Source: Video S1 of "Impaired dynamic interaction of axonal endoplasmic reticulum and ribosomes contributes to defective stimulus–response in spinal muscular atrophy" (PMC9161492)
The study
The authors culture motoneurons from the lumbar spinal cord of E13.5 mouse embryos, from a mouse model of type I spinal muscular atrophy and from controls, and examine the ER, actin and ribosomes in axon terminals.

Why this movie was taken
It is one of a set of live recordings of the ER in axonal growth cones; this one is assigned to the filopodia. The cell is Smn−/−;SMN2tgtg: no mouse Smn, with a human SMN2 transgene. A lentivirus makes it express mCherry-KDEL (mCherry-ER), which marks the ER, shown in grey. Single panel, widefield epifluorescence, 60× objective, 37 °C, about 6 days in culture, in Tyrode's solution with 5 ng/ml BDNF. No drug is mentioned for this movie. The printed clock runs from 00:00 to 15:00 (min:s). The caption gives 2 s intervals, but the file has 271 frames, so the spacing per frame is unsure. No scale bar is visible in the frames checked.

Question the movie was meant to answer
How does the ER in the growth cone and its filopodia behave over 15 min in a motoneuron of this genotype?

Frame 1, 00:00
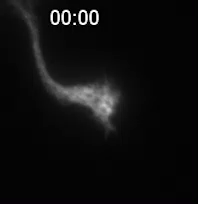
The motoneuron's axon ends in a growth cone, and its ER runs continuously from the visible shaft into that terminal; in neurons generally the same ER network extends back to the soma, which is out of view here. mCherry-KDEL sits in the ER lumen, so it reports where ER is; the plasma membrane, actin and microtubules are unlabelled, and any filopodium without ER is invisible here. In growth cones generally, microtubules and their motors carry ER tubules into the central domain, while actin and myosins help shape the periphery and are thought to draw ER into filopodia. There the ER could supply calcium, lipids and locally made membrane or secreted proteins. Smn loss is known to disturb axonal RNA transport and translation [PMC11377325], and motoneuron growth cones from an SMA mouse model hold less β-actin mRNA and protein [PMC3062555]. The human SMN2 transgene makes only a little full-length SMN, so the recording asks how mobile the ER remains and whether it enters and leaves filopodia.

At the start, this cell has supplied its terminal well with ER. The signal is dim along the shaft and stronger in the widened growth cone, densest near the distal edge, where mottling and a ring-like patch suggest a network around ER-free spaces, probably other organelles. Part of the brightness may be terminal thickness, which widefield sums. ER already reaches a forked distal protrusion and, faintly, a thin spike on the opposite side. One frame cannot show whether these are advancing, retracting or stable.

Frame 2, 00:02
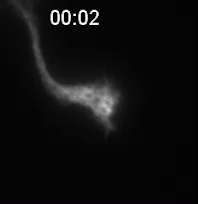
Over these two seconds the growth cone keeps its outline, and its ER stays in the same places. mCherry-KDEL still fills the forked distal protrusion and the faint spike on the opposite side, with no clear advance or withdrawal of either. The shaft is also unchanged. That is reasonable for the time available: in other cells, ER tubules commonly extend along microtubules at around a micrometre per second or less, and filopodia usually grow or shrink more slowly.

Inside the terminal, the ring-like patch near the distal edge persists, so it is more likely a real ER arrangement around an unlabelled space than momentary noise. The finer mottling in the central and distal growth cone differs slightly, with some ER-poor gaps looking sharper. Tubules or the organelles between them may be shifting, but a small focus change could look the same, so this pair cannot establish remodelling or show any effect of Smn loss.

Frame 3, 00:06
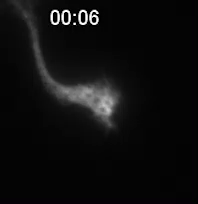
The ER has probably begun to pull back from one branch of the forked distal protrusion. At 00:02 mCherry-KDEL traced a thin prong well beyond the fork; four seconds later that prong is shorter and very faint, while the base of the protrusion and its other branch still hold ER. The loss is therefore local. Either the ER tubule withdrew inside a persisting filopodium, or the filopodium itself shortened and took its ER along. Actin retrograde flow, with myosin pulling, could drive either. With the membrane unlabelled I cannot separate them, and a prong lifting out of focus would also dim.

On the opposite side, the faint spike keeps its ER but seems to lean slightly differently, as a flexing filopodium would. Within the terminal, the ring-like patch persists while its ER-poor centre changes shape, which modestly favours slow rearrangement of the network or of the organelles it surrounds. The shaft ER is stable, so any mobility so far is in the growth cone and its protrusions.

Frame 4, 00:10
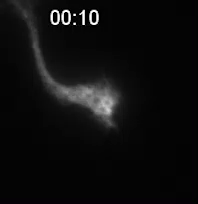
The ER network inside the growth cone is adjusting locally within seconds while the terminal keeps its outline. The ER-poor centre of the ring-like patch, which had deepened at 00:06, now holds slightly more mCherry-KDEL again and is about as distinct as at the start, so this space persists. A shallower gap beside it, nearer the distal edge, has gradually become less distinct since 00:00, while the larger gap on its proximal side keeps its depth. Such separate changes fit ER tubules sliding around organelles, or the organelles themselves moving. A uniform focus drift would be expected to sharpen or blur all the gaps together, although organelles at different depths could still mislead.

In the forked protrusion, the faint remnant of the withdrawing prong is now almost gone, which supports local loss of ER from that branch. The other branch keeps its ER, and its tip may reach slightly farther out, so the two branches probably behave independently. That suggests control within each filopodium, perhaps by its own actin, rather than a general ER retreat. The opposite spike and the shaft ER are essentially unchanged.

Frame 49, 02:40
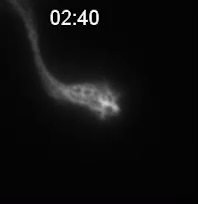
Over these two and a half minutes the motoneuron has moved ER into new protrusions while taking down the old fork. A thin ER-filled spike appears on the distal margin between about 00:12 and 00:20 and stays for roughly a quarter of a minute, the clearest sign so far that ER can occupy a new filopodium; a filopodium already holding ER and swinging into view could look similar. The fork's remaining branch persists longer than its partner. By 00:50 it forms one border of a dim veil, probably a thin lamella holding little or loosely spread ER, with a second ER strand along the other side. ER mesh refills the veil by about 01:16, and the fork is absorbed into the front.

A blunt ER bar then grows from the distal margin, carries a thin point at about 01:40, swings toward the outer side of the axon's bend, and brightens into the lobe seen now. The lobe thus came from a moving protrusion, and the short stub beside it from the refilled region, with an ER-poor space between them. Local actin remodelling probably shaped these steps, with ER following or being pulled in, but the unlabelled membrane leaves that open.

Behind the edge, the ER forms a coarser mesh around several distinct gaps, probably organelles, although sharper focus may contribute. The shaft keeps its ER. ER in this Smn-deficient terminal is therefore still mobile; whether less so than in controls cannot be judged here.

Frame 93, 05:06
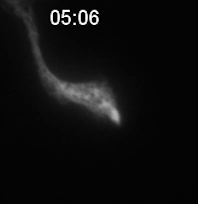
The motoneuron has grown a new ER-filled protrusion and is now packing it into a dense, tapering tip. The lobe and stub of 02:40 did not simply swing into place. ER first drew back into a compact bright patch behind the front at about 03:00, and the margin rounded off, showing short fine ER points on its outer side by 03:35. From about 03:50 to 04:20 a narrow protrusion extended from the outer part of the front, with mCherry-KDEL reaching its tip and finer ER points beside it. ER therefore moved into newly formed protrusion within half a minute, by about an eighth of the growth cone's length. Actin assembly probably pushed the margin out, with ER drawn along by actin motors or carried on invading microtubules; none of these is labelled.

Since about 04:40 the protrusion has shortened, thickened and brightened while bending further outward, so its ER is probably being compacted as it is pulled back, as retrograde flow would do; a thicker tip would add brightness in widefield. A faint wisp beyond it shortens over the last ten seconds.

Behind it, the large gaps of 02:40 have given way to finer mottling that still shifts within seconds, although focus may contribute. The shaft ER remains continuous, so the terminal has reorganised without losing its supply line.

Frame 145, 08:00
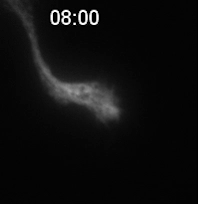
The motoneuron has drawn back the dense ER tip of 05:06 and tried other shapes at the same edge, which is now broad and blunt. The packed ER moved steadily toward the central growth cone until about 05:45, as expected if retrograde actin flow or contraction pulls on it, although actin is unlabelled. The tip then split, sending a short ER point toward the inner side of the bend at about 06:15, widened into a mesh with gaps near 07:00, and tapered again to a brief point at about 07:30–07:40. So the wedge was temporary, and the front has gathered ER more than once since.

A compact bright patch left from that last point still sat near the edge ten seconds ago and has since become more diffuse, so the spreading probably continues on a scale of seconds. mCherry-KDEL now fades into a faint skirt on one side and short, weak spikes on the other. The actin-rich margin may have widened and let ER tubules splay out, or a thick, folded tip may have flattened, lowering the summed signal without much ER leaving; focus could add to the dimming.

In the central growth cone, ER-poor gaps sharpen over the same seconds as the distal patch softens, which favours local network or organelle movement, though a tilted focus remains possible. ER also looks denser along the inner side of the axon's bend and fuller on the opposite flank of the neck, but transport direction cannot be read here.

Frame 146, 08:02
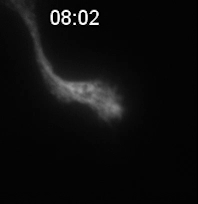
The motoneuron's ER held its arrangement over these two seconds, and the terminal did not advance. The shaft, neck and growth cone all shift together by a similar amount, with the gaps inside the network carried along, so this is the whole field moving, most likely a stage or sample shift, rather than outgrowth or bending of the axon. Real extension would move the leading edge relative to the neck and the central gaps, and it does not.

Relative to the cell, the paired ER-poor spaces in the central growth cone keep their places, though the more distal one looks less clear. They therefore last at least a few seconds, as spaces around organelles might. The distal ER patch stays put and diffuse, so the spreading I inferred at 08:00 does not visibly continue here. The short spike on the opposite margin is less distinct, but a slight focus change during the shift could explain that.

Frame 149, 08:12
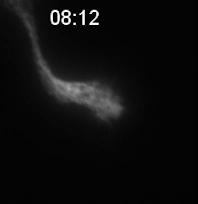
The motoneuron's terminal settles back with the rest of the cell after the shift of 08:02, while its ER goes on spreading slowly. In the first four seconds shaft, neck, central growth cone and tip all return together, undoing roughly three fifths of the earlier jump, so this too is movement of the sample and not withdrawal. Over the next six seconds the shaft and central domain slip very slightly further back than the tip, by only about one per cent of the growth cone's length. That is too small to tell stretching of the terminal from changes of its ER pattern.

Relative to the cell, mCherry-KDEL brightens slightly in the proximal central domain within the first four seconds, while the compact distal patch fades by nearly a tenth and merges into the surrounding mesh. The spreading inferred at 08:00 therefore paused at 08:02 and has now resumed. ER may be moving proximally, but the staggered timing means a direct transfer cannot be assumed, and focus could contribute. The paired ER-poor spaces in the central growth cone both persist, although the pattern around the more distal one changes, consistent with tubules moving around longer-lived organelles. Short ER-containing points along the distal margin become clearer without extending much, so filopodial entry is not established.

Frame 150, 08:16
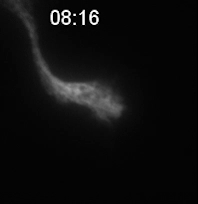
The motoneuron holds nearly still over these four seconds, with only small adjustments in its ER. The lower shaft drifts very slightly toward the outer side of the bend, hardly more than its usual flicker from frame to frame, and this brings it back to where it lay before the jump at 08:02. It therefore gives no good evidence that the axon is bowing or that its tension is changing. The leading edge stays where it was.

Inside the terminal, the proximal ER-poor space persists with a clearer rim, and the bright mCherry-KDEL spot beside it holds its place, while a more proximal spot softens. The mesh is probably still adjusting, with no clear net ER transport. The short ER points on the distal margin persist; the notch beside one sharpens, but none clearly extends. A terminal this quiet for a few seconds, between larger changes of shape, suggests that ER rearranges in bursts along the margin while the central network changes more gently.

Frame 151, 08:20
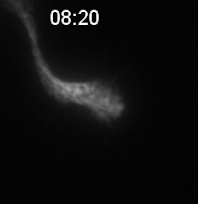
The motoneuron keeps remodelling the ER mesh inside a terminal that is otherwise holding still. In the central growth cone, mCherry-KDEL strengthens on the distal rim of the persistent ER-poor space, which looks slightly narrower, while the broader gap just distal to it changes outline but keeps its depth. The bright spot beside them stays in place. ER tubules probably slid along or branched around these spaces, with the spaces themselves lasting, as they would if each held an organelle. Slightly sharper focus could also make the rim look crisper.

At the leading edge, the notch I noted at 08:16 becomes shallower as ER signal fills between the points, while an ER-poor cleft opens on the opposite side of the tip. ER is therefore probably shifting along the margin, with no clear advance into filopodia. The lower shaft and neck stay in place within their usual flicker, so nothing here reports a change in the pull on the axon.

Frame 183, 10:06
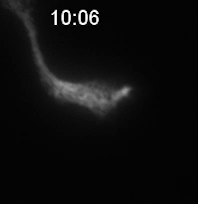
The motoneuron has sent a narrow, ER-packed protrusion out of its leading edge and swung it toward the inner side of the axon's bend. After 08:30 the blunt front gathered to a point, with short ER points along its outer margin. Between about 08:45 and 09:25 this point grew nearly straight ahead by roughly an eighth of the growth cone's length, with mCherry-KDEL filling it almost to the tip. It then kept its length and rotated inward by about 25 degrees until now, while the rest of the former front drew back to a blunt corner on the outer side. So ER entered new space by extension first and turned afterwards.

Local actin assembly could drive the extension, with ER drawn in by actin motors or along invading microtubules. Uneven contraction or adhesion at its base could turn it; all of these are unlabelled. This repeats the extension seen near 04:00 but turns the other way, so this Smn-deficient terminal can still send ER into new protrusions in changing directions.

Over the last ten seconds the protrusion's faint outer end shortens slightly while the ER just behind it brightens, so ER may be compacting there, although focus could contribute. At its base, ER-poor gaps partly fill, so the network is still remodelling.

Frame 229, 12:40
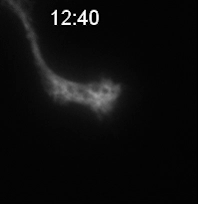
The motoneuron has drawn its narrow protrusion back and spread the ER into a broad, squared-off front. The packed ER end retracted mainly between about 10:20 and 10:55. As it left, it uncovered a faint, thin ER thread running beyond it, about a fifth of the growth cone's length, which stayed until roughly 11:20 before fading. This looks like a single tubule or fine bundle left in a filopodium or retraction fibre while the bulk of the ER withdrew, so bulk ER and filopodial ER can part company; whether the fibre outlasted its ER is unknown.

The retracted ER settled around an ER-poor space, forming a ring by about 10:50 that persists until now, nearly two minutes, while the mesh beside it changes. It probably encloses an organelle or vacuole. Short spikes also came and went on the inner and distal margins near 11:30–11:45, and later on the outer corner and inner side, so ER still enters small protrusions briefly without a lasting advance.

The outer corner has barely moved, so the inner side was probably reshaped around a more stable, perhaps anchored, outer side. Extension, packing and withdrawal have now followed each other here as they did around 04:00–05:45, so this looks like repeated probing. Behind the front the terminal has a narrower waist, where gaps become clearer over the last seconds.

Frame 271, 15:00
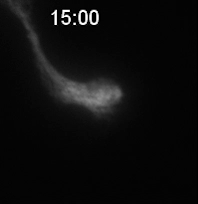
The motoneuron ends the recording with its ER drawn into a rounded, club-like front, having given up the squared corners of 12:40. The ER ring near the inner corner lasted into the fourteenth minute: its distal rim brightened to a crescent at about 13:40 and the space was lost by about 14:00, roughly three minutes after it formed. The mesh then became finer and streaked, many streaks running along the terminal, as ER on microtubules might. A short distal ER point grew out again near 14:30. In the last ten seconds it blunts and its ER brightens, suggesting local compaction, though the final frames are also softer in focus.

In the lower shaft and neck, the dense ER now lies closer to the inside of the bend, while the upper shaft moves less and the neck's outer edge stays put. The ER of the neck has therefore spread inward, leaving a dim veil on the outer flank. This fits a dense bundle pulled across the bend, perhaps by axonal tension, with a thin lamella still attached outside, but neither is labelled.

Over 15 minutes this Smn-deficient terminal repeatedly sent ER into protrusions and withdrew it, ending with its front no farther from the neck than at the start and with the shaft connection kept. ER can therefore still move here, but whether its filopodial mobility is impaired requires the control cells.

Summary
The motoneuron's ER runs continuously down the visible axon into a growth cone, where it forms a mesh around ER-poor spaces. In growth cones generally, microtubules supply central ER, while actin and myosins shape the margin and help draw ER into filopodia.

At 00:00, mCherry-KDEL filled a forked distal protrusion and a faint opposite spike. One branch lost its ER by 00:10; the other bordered a dim veil at 00:50 and was absorbed by 01:16, as a new ER bar grew and swung into a lobe (02:40). Two larger cycles followed. A protrusion extended on the outer side (03:50–04:20), was packed into a dense wedge (05:06) and drew back by about 05:45. After a brief point at 07:30–07:40 and a blunt front at 08:00, another extended (08:45–09:25), swung inward (to 10:06) and withdrew by 10:55, leaving a thin ER thread for about half a minute. The front was then squared (12:40) and finally rounded (15:00). The sudden movement of the whole cell at 08:02, largely undone by 08:06, was a sample shift. The growth cone thus reshaped repeatedly with no net advance, probably through actin turnover.

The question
The movie answers partly. The ER stayed mobile and connected to the shaft, and it entered new protrusions within about half a minute (03:50–04:20, 08:45–09:25), each by roughly an eighth of the growth cone's length. Thin structures also gained or kept ER briefly: a spike appeared within seconds (00:12–00:20), and a thread stayed after the bulk ER left (10:35–11:20). Such fine ER was faint and short-lived. Without a membrane marker, ER movement cannot be separated from movement of the filopodium, and without a scale bar there are no speeds in micrometres. The companion control (Smn+/+;SMN2tgtg) growth cone looks different: it carries long, branching ER-filled processes for much of its 15 minutes, while this cell shows mainly blunt protrusions. That fits reduced filopodial ER after Smn loss, but it is one cell of each genotype with different shape and display, so it is not proof.

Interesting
1. ER at the front extended, compacted and withdrew at least twice (03:50–05:45, 08:45–10:55), first on the bend's outer side and then toward its inner side. This could be actin-driven probing that redirects the terminal, with retrograde flow packing the ER. Confidence is high for the changes and low for true cycling. Imaging ER with membrane and actin markers, with and without myosin inhibition, would test it.

2. A thin ER thread outlasted the withdrawing ER mass (10:35–11:20). Filopodial tubules may be held by an attachment separate from the one that moves the bulk ER. The thread is clear, its cause uncertain; it could lie in a retraction fibre. ER imaging with membrane, actin and microtubule markers would tell, and counting such threads in both genotypes would test an Smn effect.

3. One ER-poor space kept an ER ring for about three minutes (10:50–13:50) while the mesh around it changed. It may hold a large endosome, a vacuole or clustered mitochondria contacting the ER. Confidence is high that the space lasted and low for its content. Co-imaging organelle markers and ER–mitochondria contact reporters in both genotypes would test it.

